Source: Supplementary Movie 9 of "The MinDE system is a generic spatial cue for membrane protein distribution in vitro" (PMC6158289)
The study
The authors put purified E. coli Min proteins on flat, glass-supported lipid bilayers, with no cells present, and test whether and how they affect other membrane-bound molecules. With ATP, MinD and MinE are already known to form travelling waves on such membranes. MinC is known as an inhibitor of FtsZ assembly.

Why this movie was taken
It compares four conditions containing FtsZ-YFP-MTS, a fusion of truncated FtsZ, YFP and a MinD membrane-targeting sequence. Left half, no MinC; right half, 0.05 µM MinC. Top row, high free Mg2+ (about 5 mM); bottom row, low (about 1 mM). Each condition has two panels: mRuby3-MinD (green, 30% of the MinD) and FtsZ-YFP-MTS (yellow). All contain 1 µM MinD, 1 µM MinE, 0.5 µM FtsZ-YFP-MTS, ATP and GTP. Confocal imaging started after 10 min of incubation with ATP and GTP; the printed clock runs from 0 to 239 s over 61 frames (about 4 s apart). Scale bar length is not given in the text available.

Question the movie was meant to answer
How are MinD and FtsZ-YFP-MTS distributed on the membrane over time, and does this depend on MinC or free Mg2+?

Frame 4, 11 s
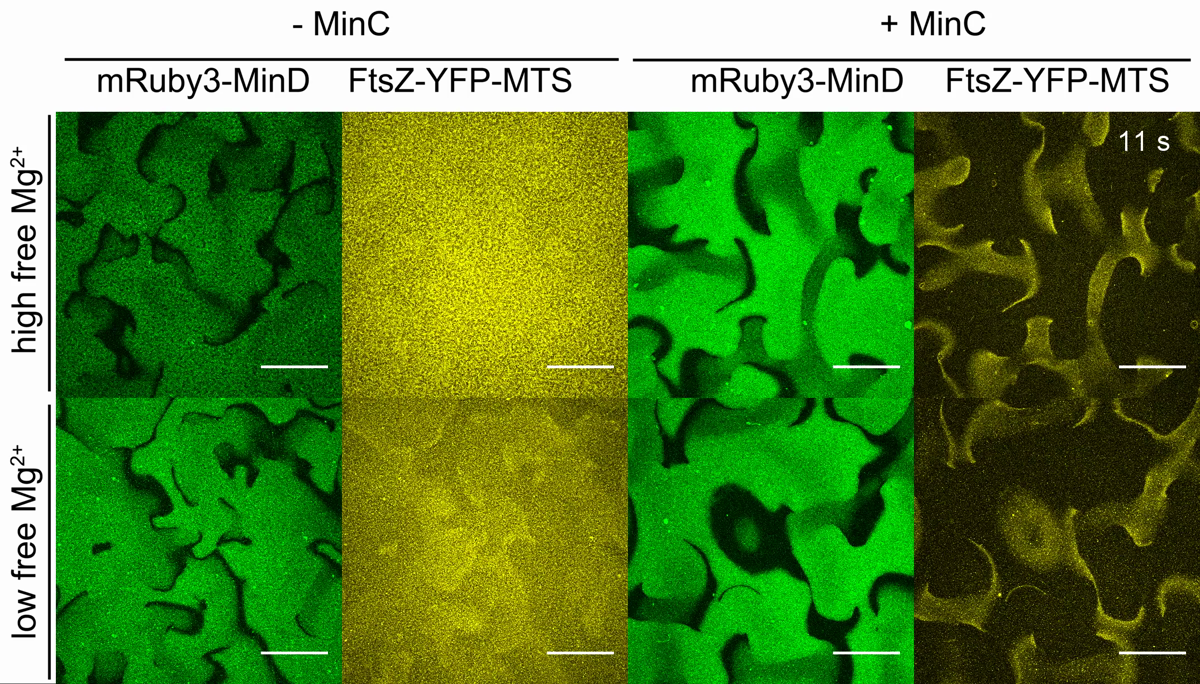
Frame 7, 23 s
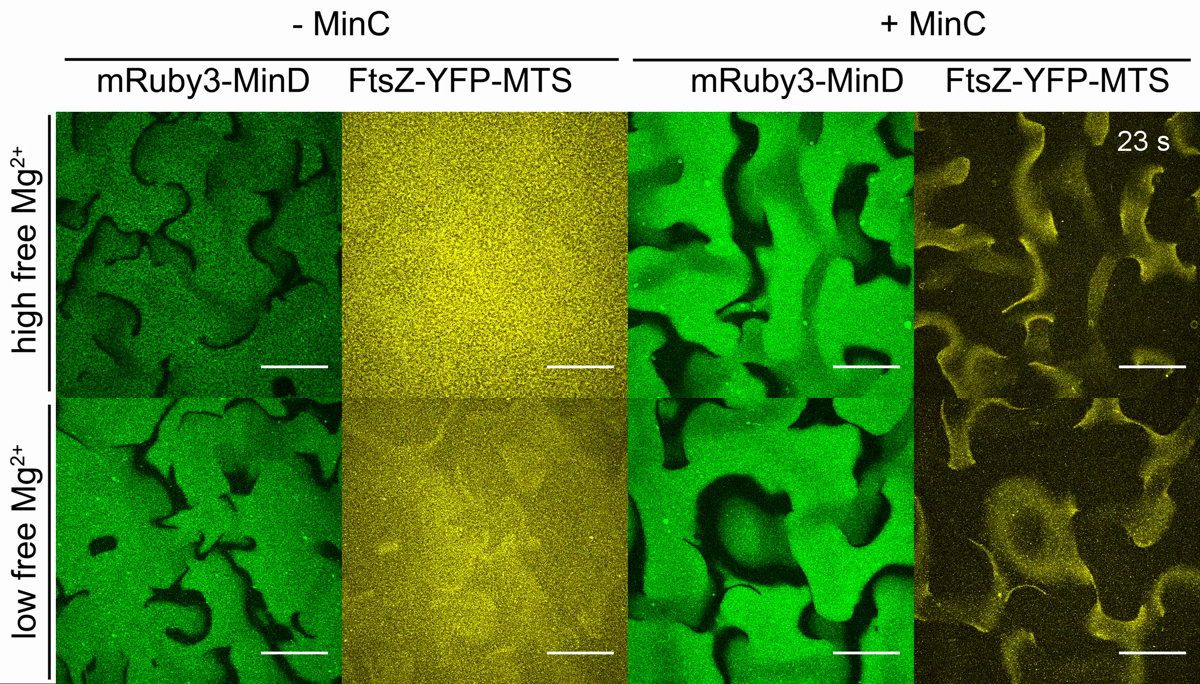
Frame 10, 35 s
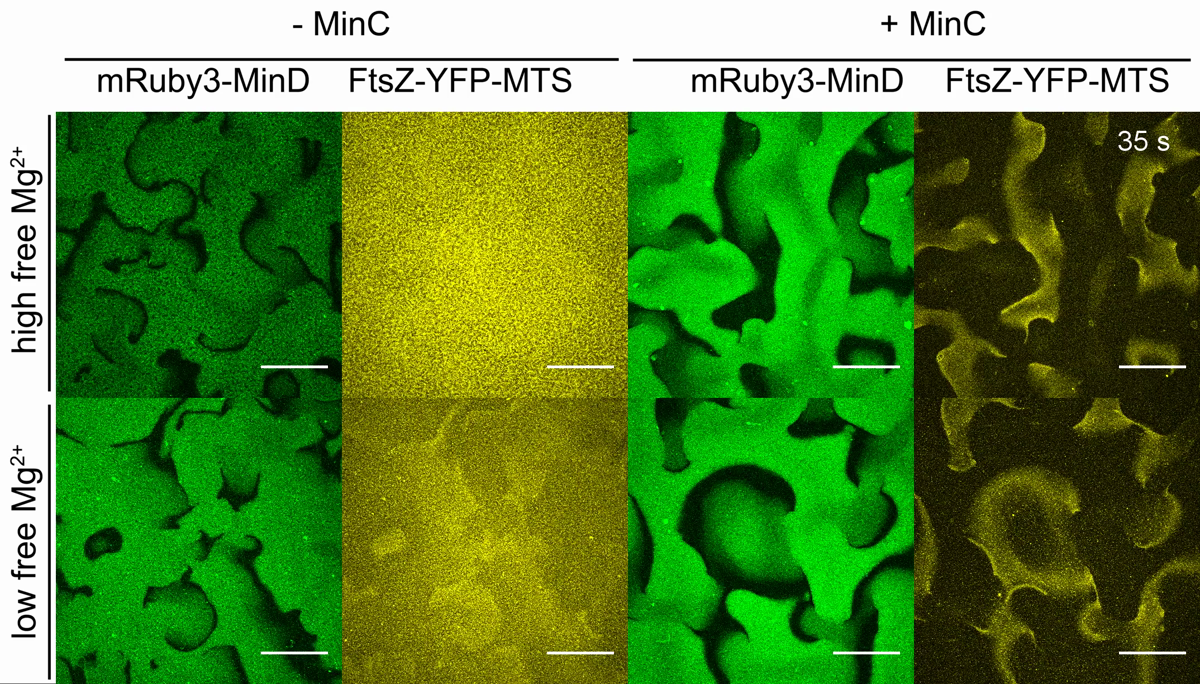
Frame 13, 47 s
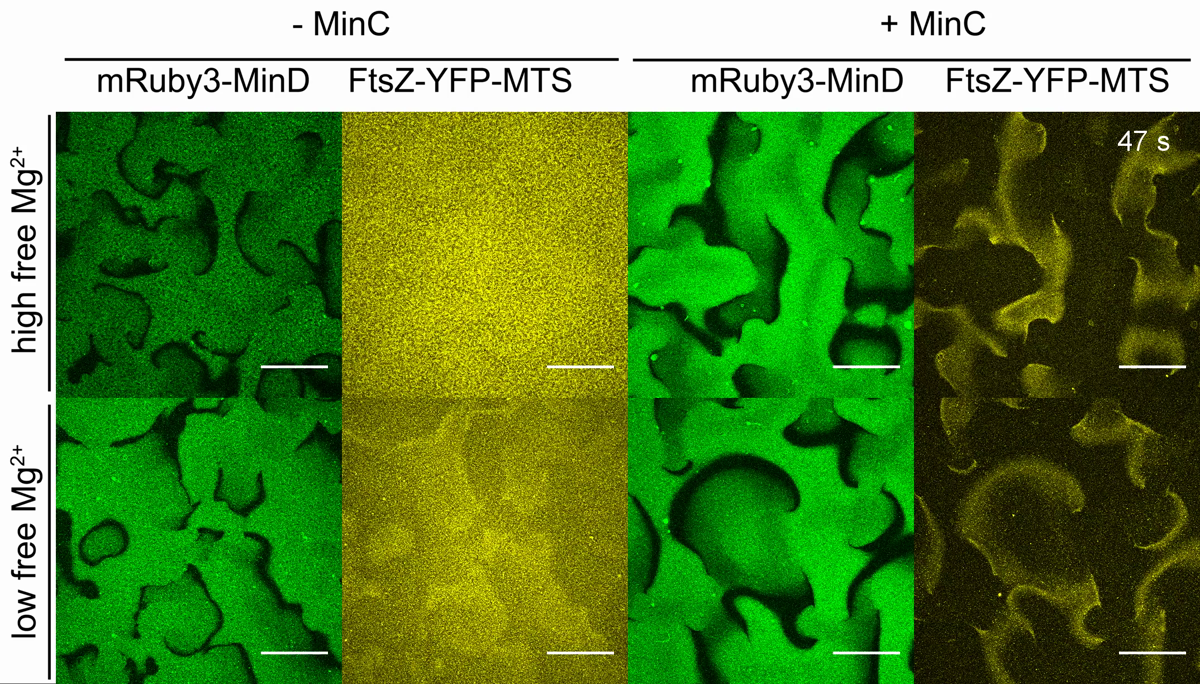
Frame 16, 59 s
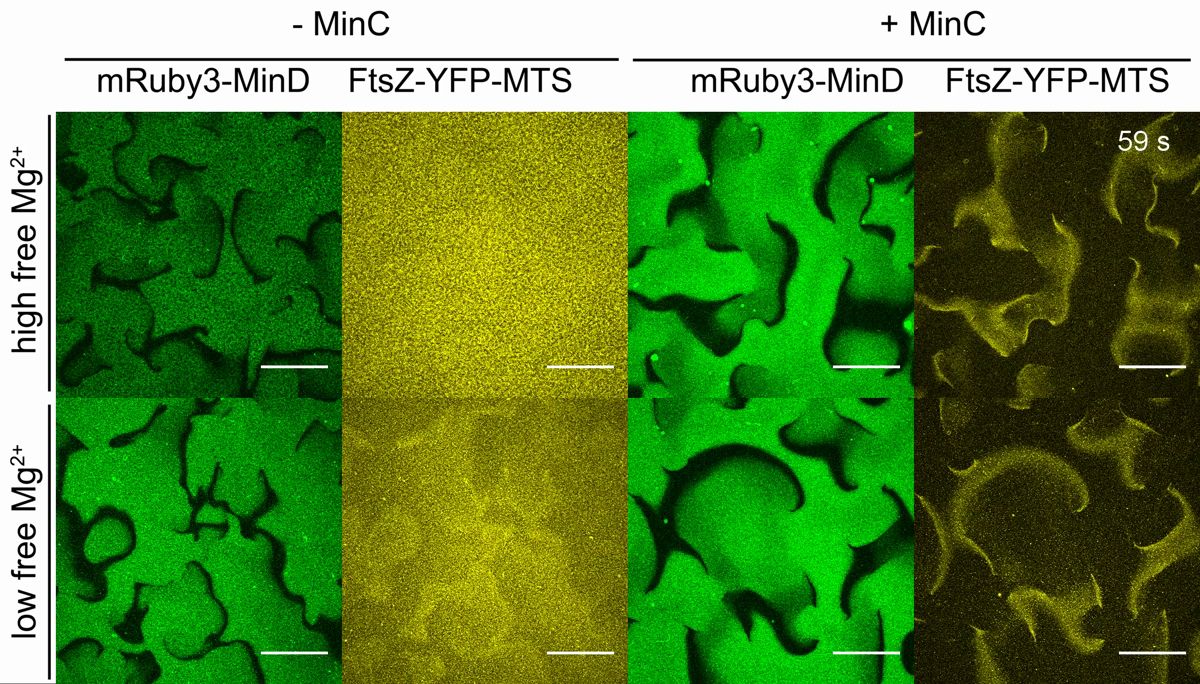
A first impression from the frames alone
The place where MinD rebinds first is also where it is next released, as if bound MinD carried a local clock. At 11 s MinD reappears in the centre of the ring. The dip at 119 s and the hole at 123-127 s open at practically the same place, far from any front and with no obvious bright speck there. MinD thus stays bound for about 110 s. In the high-Mg2+ central channel, MinD returns around 107-119 s and the strip is cleared again around 211-215 s, a broadly similar dwell. Inference: slow accumulation of MinE (or a MinD/MinE ratio) after rebinding may set the release time locally, so the recurring pattern is a stored map of domain ages. A fixed membrane defect is the main alternative.

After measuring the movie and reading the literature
MinD patches detach in the order they attached
On these artificial membranes each spot of MinD falls off roughly 80-110 seconds after it attached, so a place that refills first is usually emptied first; this is ordinary behaviour of a repeating Min wave, and the movie cannot show whether age, a fixed spot or a passing front sets the timing.

First, what cannot be shown: the core is a single event, the movie ends before its third opening is due (age 92 s), MinE is unlabelled, and no local reset was made. Age, place and passing fronts are therefore not fully separable here.

MinD binds this membrane, stays, and is then stripped off in moving dark zones. The first reader saw MinD return first at the core of a dark ring (MinC, low Mg2+) and the same core go dark next. The pixels confirm it: first rebinding, next release and second rebinding lie within about 5 um, at 9, 121 and 148 s. The hole opened 30 px from any dark zone, with no bright speck under it. The high-Mg2+ strip also holds: bound 83-103 s at 4 of 4 points.

The relation is general. In 4 of 4 panels, a pixel's rebinding time predicts its next release (rho 0.88-0.94; dwell SD 10-16 s against 37-41 s shuffled), with slope near one. Movie 2 is the textbook form: 6 of 6 target centres, 15 of 15 timed cycles, released 56-80 s after refilling. The core is just the leading phase of a repeating pattern.

Is it a local clock? Partly. Any regular wave train gives this correlation. A sharper test compares local wave slowness: with MinC the release wave partly copies the earlier rebinding wave (rho 0.59, 0.57), without MinC only weakly (0.25, 0.33). Other results speak against a strictly local clock. Where another front arrives, dwell is about 94 s instead of 110 s. In Movies 4 and 8, 80 isolated holes opened at places of only moderately high local age (median rank 0.69 and 0.61). Successive dwells at the same pixel correlate (0.28-0.58), so place matters too, or geometry lasts. Hole sites do not clearly recur in Movies 4 and 8 (0.15 and 0.00 against 0.05 and 0.04).

The source paper plots the recurrence in Fig. 5b without discussing its timing in the passages found; Supplementary Fig. 16 is too brief. The idea is in print: Min phase waves as phase-shifted local oscillations (PMC8175580) and a MinE-dependent switch from stable to unstable MinD (PMC10691731).

Verdict: real and ordinary. A bound phase of roughly fixed length is supported; MinE as the timer is untested, and a pacemaker spot is not excluded. Next: labelled MinE, or a local phase reset, followed over more than three cycles.

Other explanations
1. Fixed membrane heterogeneity (pacemaker spot). For: two rebindings and the release between them within about 5 um; successive dwells at a pixel correlate, rho 0.58, 0.41, 0.39, 0.28 in the four panels and 0.37, 0.42 in Movies 4 and 8, although slow drift or lasting wave geometry would also do this. Against: no speck at the core; isolated holes in Movies 4 and 8 return within 15 px in 0.15 (n=41) and 0.00 (n=26) against 0.05 and 0.04 by chance: no clear recurrence, small samples. About 30% as a contributor at this core, where place and age are confounded. 2. Pure trigger wave without local timing. For: earlier release where another front arrives; two fronts at equal speed also give constant dwell. Against: the dip opened 30 px from any dark zone; apparent speed varies 3-4 fold and partly follows the earlier map. About 15% as the whole story; stronger in the no-MinC panels. 3. Clock restarted at rebinding rather than at release: slope of period on empty time 0.36-2.03 by panel and threshold, undecided. 4. Artefact. Against: steady frame differences, saturation 0.3% or less, stable speck. Under 3%.

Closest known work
Nearest: PMC8175580 (opened, passages). Min patterns can be phase waves, 'merely phase-shifted local oscillations' whose apparent fronts follow the phase gradient, alongside true travelling waves and spiral turbulence. Same: local oscillation carrying a phase map. Differs: closed microchambers, no FtsZ or MinC, no per-pixel dwell map in passages read. PMC10691731 (opened, passages): fits in vitro MinD and MinE time courses; MinE first stabilises MinD, then switches it to instability with positive feedback. Same: local MinE-dependent release timing. Differs: no test of recurrence of place. PMC8155659 (opened, passages): standing-wave oscillations with a MinD mutant. PMC3854456 and PMC5473585 (abstracts only): MinE membrane binding in pattern formation. Left as new: only the per-pixel dwell measurement in this preparation.

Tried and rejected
Regression of period on empty time: threshold-dependent (0.36-2.03), not used. Isolated-hole detection in the main movie: one clean dated hole in low Mg2+ with MinC, none dated in high Mg2+ with MinC; those in the no-MinC panels are small, many near fronts, not checked by eye. Third cycle at the core: movie ends too early. First view used a misplaced crop, redone. A script stopped before the main-movie panels; successive-dwell correlation was then run there, site recurrence was not (too few holes with MinC, about two cycles). Movie 2's detector missed one panel's pairing; traces at that centre supplied it.

